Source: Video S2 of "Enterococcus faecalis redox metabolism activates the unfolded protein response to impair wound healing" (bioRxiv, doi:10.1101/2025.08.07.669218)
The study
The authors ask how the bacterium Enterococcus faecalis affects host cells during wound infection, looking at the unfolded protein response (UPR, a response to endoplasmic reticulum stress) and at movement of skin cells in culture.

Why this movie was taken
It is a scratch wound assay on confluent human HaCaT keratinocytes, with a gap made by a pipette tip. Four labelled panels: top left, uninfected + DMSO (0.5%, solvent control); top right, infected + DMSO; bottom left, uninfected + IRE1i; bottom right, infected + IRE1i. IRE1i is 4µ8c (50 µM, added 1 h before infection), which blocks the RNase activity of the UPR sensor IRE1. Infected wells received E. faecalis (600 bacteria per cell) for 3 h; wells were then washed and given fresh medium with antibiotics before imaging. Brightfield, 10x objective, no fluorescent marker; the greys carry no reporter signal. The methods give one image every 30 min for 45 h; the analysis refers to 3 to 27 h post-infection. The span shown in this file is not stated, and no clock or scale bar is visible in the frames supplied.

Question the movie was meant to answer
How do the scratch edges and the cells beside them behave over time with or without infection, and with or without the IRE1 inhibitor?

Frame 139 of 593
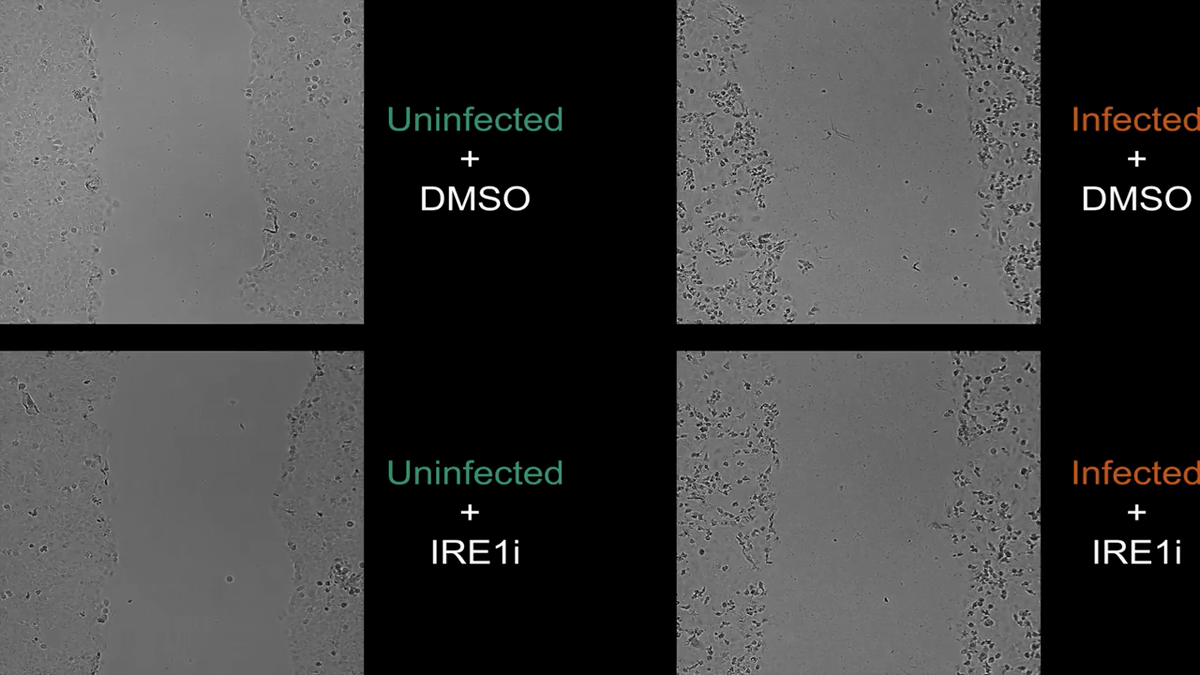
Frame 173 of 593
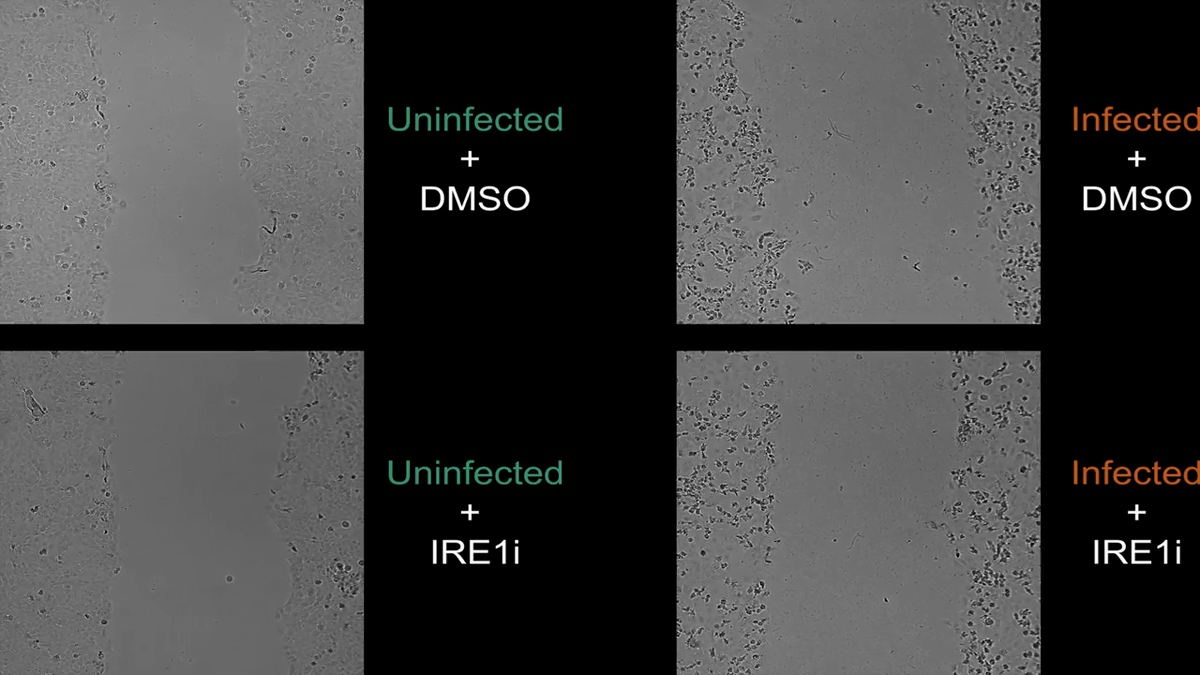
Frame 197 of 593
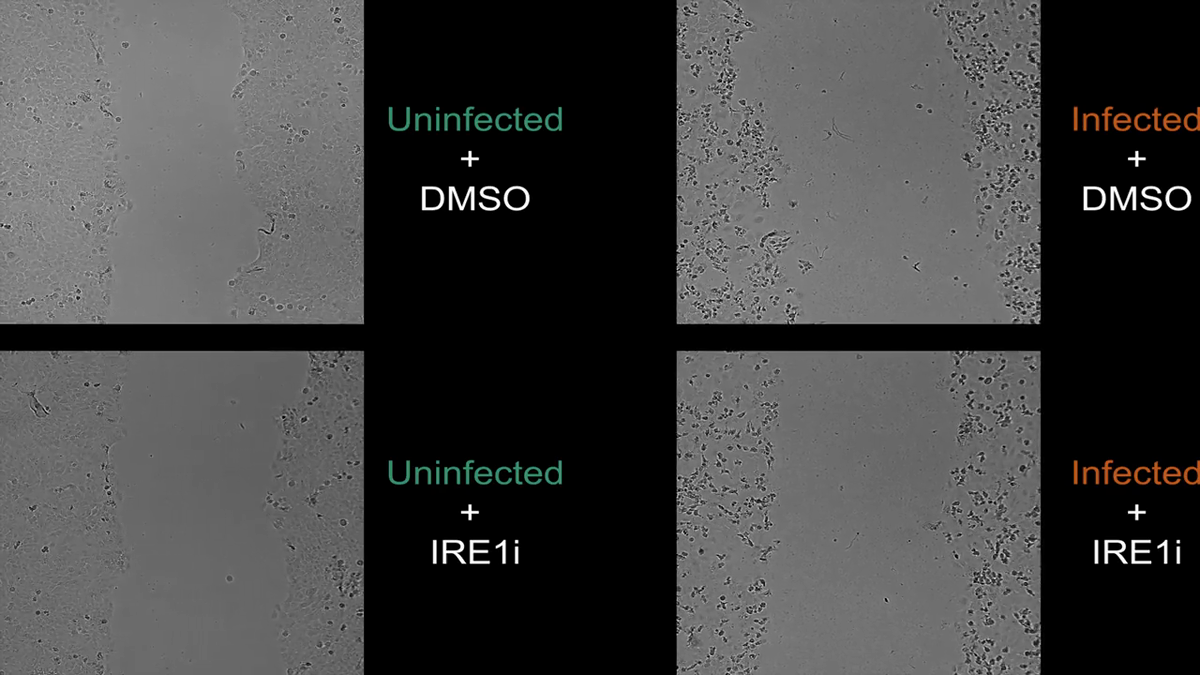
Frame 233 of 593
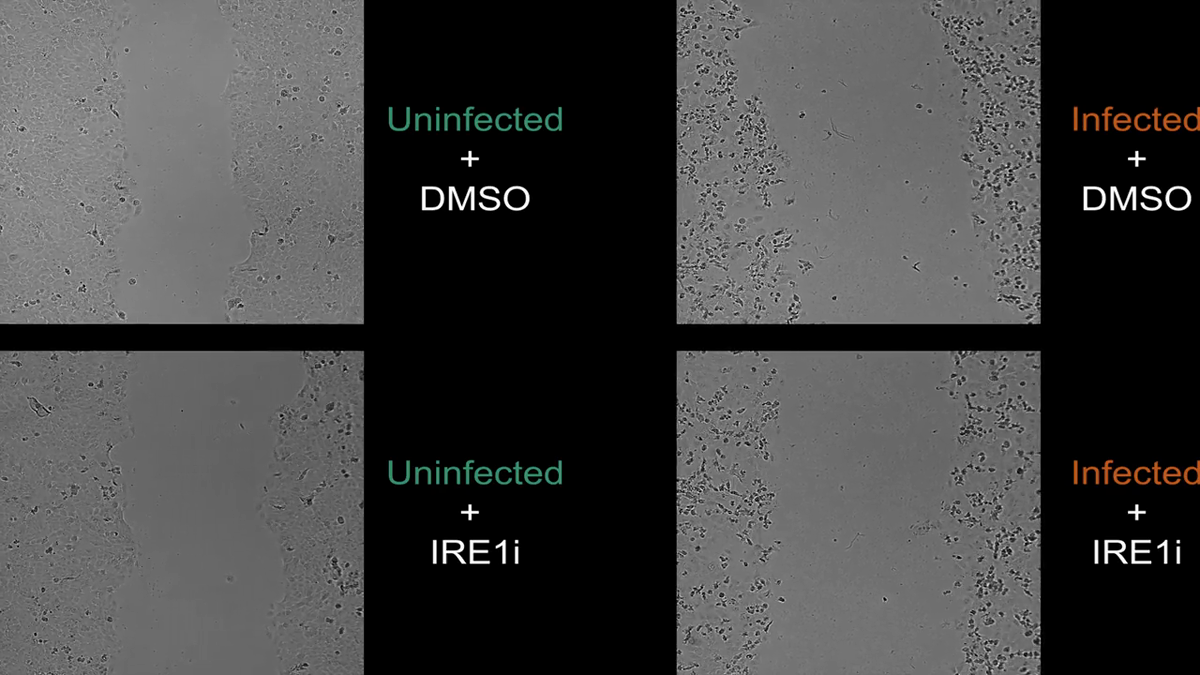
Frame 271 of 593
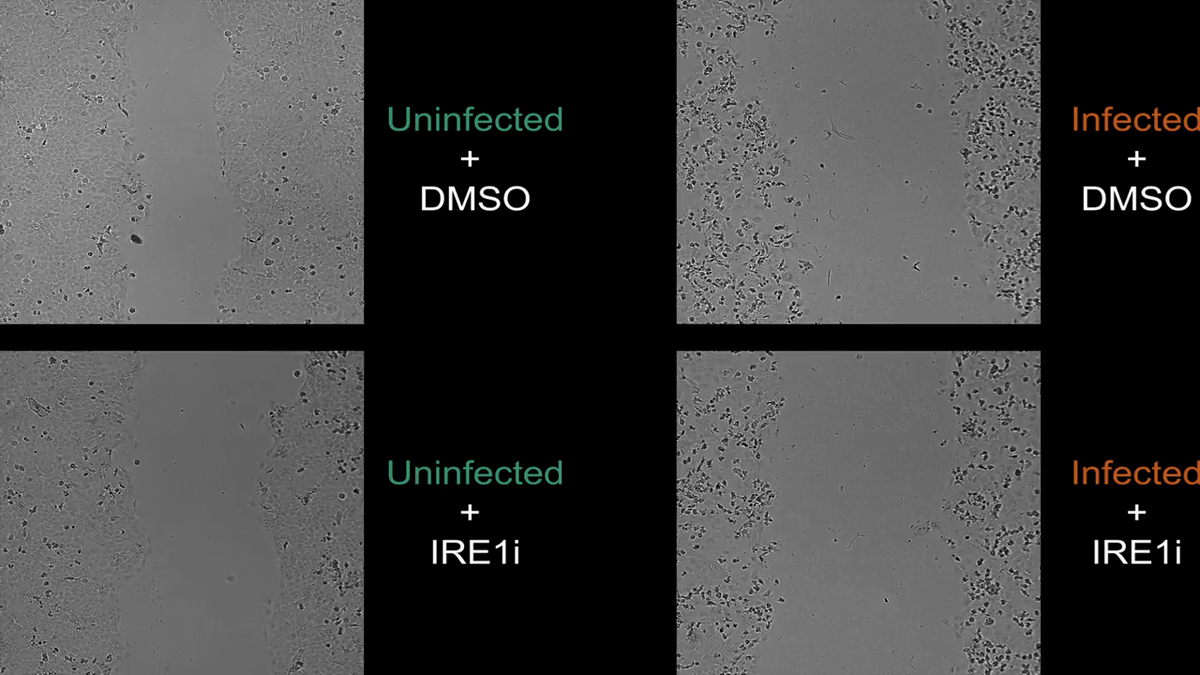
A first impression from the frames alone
Pale flat survivors rebuild a front and carry dark bodies forward. Seen: thin flat cells remain between compact bodies, occupy the left notch, and later form an outlined border along the lower right margin. That margin advances after hours of stall, and dark bodies behind it shift the same way. Infected + IRE1i shows no comparable advance. Inference: a surviving minority regains collective migration and transports dead or immobile neighbours. These cells may have escaped exposure, tolerated it, or come from outside the field. Loss with the drug could mean IRE1 RNase supports recovery, but uninfected + IRE1i is also slower, so general slowing by 4µ8c is an alternative.

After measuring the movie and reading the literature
Infected skin-cell sheets restart moving after stalling
In two of three untreated infected wells, a sheet of skin cells that had pulled back and filled with dark rounded bodies formed a moving edge of flat cells again about half a day later, and the dark bodies shifted forward with it.

What could not be tested comes first: brightfield shows neither viability nor bacterial load, and only one WT-infected well with inhibitor was available. Cause and IRE1 dependence are therefore inference.

A keratinocyte sheet injured by Enterococcus faecalis does not simply stop. In the infected + DMSO panel the sheet breaks into dark compact bodies, the gap widens, and the edges stand still. Between about 15 and 27 h the right edge moves 11-18 px into the gap, in 13 of 15 row bands, and the left edge 25-29 px, the left probably inflated by settled debris. The uninfected panel gives 28-38 px. Pale flat cells with an outlined border occupy the new ground, with dark bodies on or behind them.

The bodies move too. Right-margin bodies shift inward 4.2±0.4 px (n=55) and then 2.4±0.5 px (n=73), having begun by 10-15 h. Field drift is unlikely: block flow in the gap nets 0.0 px, although only 6-9 gap particles were tracked, with median zero and mean about -1.5. In infected + IRE1i, late body motion is near zero and the edge gains at most about 5 px. The first reader's observation stands.

It repeats clearly in 2 of 3 independent infected wells without inhibitor or added peroxide, counting this one. In Video S6 an outlined sheet reforms and bodies move about 11 px in six hours. In Video S1 the edge gains only 4-6 px, and right-margin flow points slightly away from the gap. WT panels in S3 and S4 look like the same clips and add nothing.

The best account is ordinary: cells left alive respread and migrate once wash and antibiotics have removed the bacteria. The paper's cytotoxicity at 24 h is about 10%, so a 'surviving minority' is not supported.

The IRE1 reading is weak. Flat cells persist in the inhibitor well, its right-margin bodies moved inward earlier, at 5-15 h, and from first image to 27 h its gap closes about as much as the DMSO well's. The paper's means rise late in both groups. Well variation or less initial retraction is enough.

Figures 2E, 2G and 4L plot the rebound, while the text read describes only retraction and no appreciable migration, as does the published version. Figures 3 and S4 were not viewed. Recovery of HaCaT scratch closure after peroxide is in print. What remains new is the cell-level picture: flat cells restarting the edge and dark bodies moving with it. Adding inhibitor after collapse, with a viability dye and replicate wells, would test the rest.

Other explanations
1) Field displacement or focus: unlikely; gap block flow nets 0.0 px in the key panel, few gap particles tracked; under 5%. 2) Settling debris read as an edge: contributes, especially left in S2 and right in S6, but does not explain the outlined sheet or inward tracks; about 10% as the main cause. 3) Cells entering from outside the field: same sheet movement, not separable here; about 25% contribution. 4) Proliferation: not measured; no mitomycin C was used. It would not by itself give directed body motion. 5) IRE1 RNase needed for recovery: one pair of wells fits the late rebound; against it, gap closure from first image is similar in both wells, the inhibitor well's bodies moved inward earlier, and Fig 2G means rise in both groups, about +14 (DMSO) and +8 points (IRE1i) by my reading. About 10%. 6) Well-to-well variation, general slowing by 4µ8c, or less initial retraction to regain: S1 without drug also barely recovers; about 75%.

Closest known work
Nearest opened: PMC12810646 (passages), the published version: same assay and curves, rebound not discussed in passages read. Next: PMC12839278 (passages opened): HaCaT and oral keratinocytes scratch-assayed at 24-72 h after 30 min H2O2, scored as migratory recovery; same idea of recovery after an oxidant pulse, but no bacteria, time-lapse or dark bodies. Not opened, abstract openings only: PMC9017951 (E. faecalis persists inside keratinocytes); PMC8554533 (GCN2 needed for keratinocyte collective migration via ROS and amino acids). Search for 4µ8c ROS scavenging found no relevant paper. Left as new: the cell-level view of the plotted rebound, flat cells forming the restarted edge and dark bodies moving with it.

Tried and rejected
Tests the claim needs that could not be run on brightfield files: viability, bacterial load, XBP1 splicing, inhibitor added after collapse, replicate inhibitor wells. A first combined script returned nothing and was split. Single-frame edges were jumpy: uninfected+IRE1i drift was unreliable and S1 uninfected failed once its gap closed, so those curves were not used; a check uses median times, row bands and two thresholds. Tracks cover only bodies linked through each whole window and may favour slow ones. Gap area also counts settled debris and its first image is a single frame after a small stage shift. Proliferation and entry from outside the field were not measured.

